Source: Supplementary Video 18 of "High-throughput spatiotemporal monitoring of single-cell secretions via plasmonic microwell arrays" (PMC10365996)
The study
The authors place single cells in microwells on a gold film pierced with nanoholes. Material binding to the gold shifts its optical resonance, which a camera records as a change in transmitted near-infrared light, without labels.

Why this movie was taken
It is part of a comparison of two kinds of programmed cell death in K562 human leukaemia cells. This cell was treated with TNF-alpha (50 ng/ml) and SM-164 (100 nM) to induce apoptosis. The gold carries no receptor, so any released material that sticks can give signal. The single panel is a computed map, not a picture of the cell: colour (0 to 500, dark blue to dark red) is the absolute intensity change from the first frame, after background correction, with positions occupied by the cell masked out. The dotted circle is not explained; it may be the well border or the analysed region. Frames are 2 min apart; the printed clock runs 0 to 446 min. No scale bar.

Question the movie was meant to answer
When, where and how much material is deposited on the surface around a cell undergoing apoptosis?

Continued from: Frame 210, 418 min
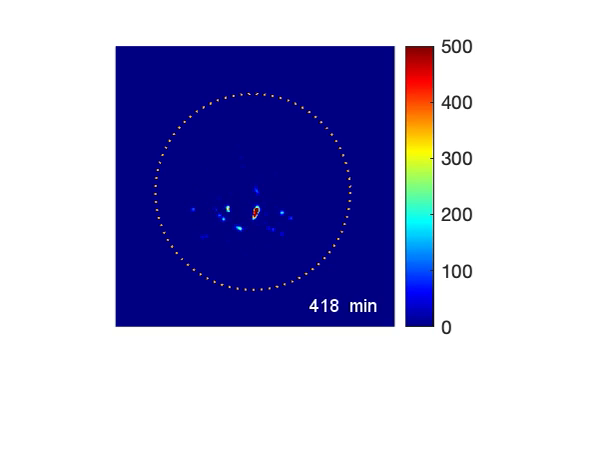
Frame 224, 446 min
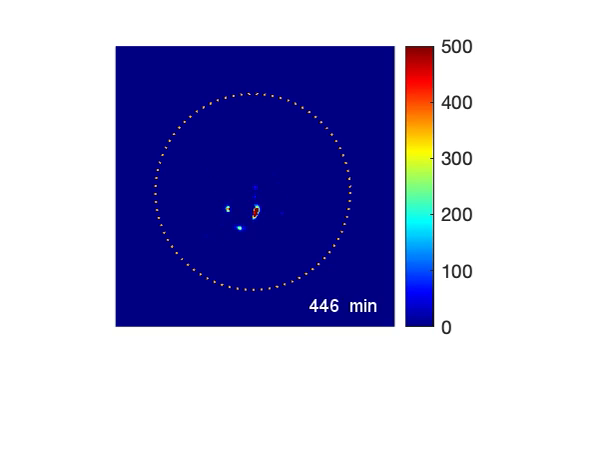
The cell ends the recording as a still cluster of rounded bodies about 1.5 times its starting outline, still in one piece, with its signal on the gold reduced to three fixed sites at its margin. The right flank patch keeps its position, shape and saturated core for 28 minutes. A resting body, or membrane stuck there, would do this; saturation hides further build-up inside the patch, and the movie ends before it can outlast the contact. The left site mostly holds, while the site below the cell flickers, dimming at 432, 436 to 438 and 444 min and recovering between. The paired film stays steadily darker there, so the flicker need not mean detachment; it is a small adhered deposit or light bent around the cell's edge.

The outer spots spread around the cell at 428 and 442 min but nearly vanish by 432 and 446, some reusing old sites, so vesicles have not visibly accumulated.

Overall, blebbing and fragmentation left little on the gold: lasting signal is small and confined to the cell's edge. A companion map of a necroptotic cell instead floods about half its well within minutes, on a scale 24 times larger. The contrast fits apoptosis with a membrane that never spilled much, as known from other work, although no membrane or caspase marker is present and released material that did not stick would be missed.

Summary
TNF-alpha with SM-164 is known to remove the cIAPs and relieve XIAP, freeing caspase-8 and the executioner caspases. Caspase-cleaved ROCK1 then drives contraction and blebbing (PMC8087448), and in Jurkat and similar cells blebbing runs for hours before the membrane fails (PMC6288192), so released material should be mostly packaged. The gold reports anything entering its shallow sensing zone, including the cell's own edge.

The paired transmitted-light film of the same cell supplies what the map hides. The cell stays compact to about 78 min, while its edge signal moves around a blank, masked patch from frame to frame. A first bleb appears at 80 min, lobes multiply by 98 min, and from about 120 min the cell becomes an elongated cluster of rounded bodies, reaching about twice its starting outline near 168 min. Edge signal is strongest and most extensive from 124 to 168 min. After about 190 min the cluster is nearly still, compacts to about 306 min, pushes out one body at 328 to 338 min and then rests. Signal narrows to the left flank, the right flank and a site just below the cell. The bodies stay together, and no broad spill appears.

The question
Partly. Signal is strongest at the cell's edge, greatest during blebbing and fragmentation, and mostly reverses, so little of it is lasting deposit. Faint spots reach about 70% of the way to the well rim (98 min) but do not persist; by 446 min signal lies within about 40%. At no time does more than about 2% of the well floor exceed 100, and at the end it is under 1%. A companion map of a necroptotic cell, on a 12,000 scale, exceeds 500 over about half its well from 24 min on and keeps it. The best deposit candidates are the right flank patch and the weaker site below the cell, both darker in the paired film than at the start, as binding should make them; contact or light bent around the cell could do the same. Amount cannot be measured, because the scale saturates and is absolute. Apoptotic shape change is clear from 80 min, but the exact moment of death and the membrane's state are not reported.

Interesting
1. Blebbing leaves almost no mark beyond the cell. The cell fragments between 98 and 168 min, yet nothing spreads or stays around it. Its membrane probably held and its bodies remained attached, but soluble or non-sticking release would be missed. I am confident of the contrast with the necroptotic map, less of its cause. A membrane-exclusion dye with annexin V, and a gold surface that captures vesicles, would test it.

2. The cell's activity falls in order: restless edge, blebbing, fragmentation, near stillness by about 190 min. Contractile force may run down as the cytoskeleton and energy supply fail. I am sure of the sequence, only moderately of the cause. A caspase-3 reporter with and without a ROCK or caspase inhibitor would test it.

3. Part of the map's flicker is not biological. At 410 min almost every site vanishes for one frame, and at 54 and 98 min outer clusters appear for one, while the paired film shows no matching change. Before blebbing, the edge signal also tends to be weakest when the cell looks most as it did at the start, and the sites then are as often brighter as darker, which suggests moving edges rather than binding. My confidence is fairly high. Signed maps, a fixed cell and an empty well would separate edge movement and correction noise from deposit.

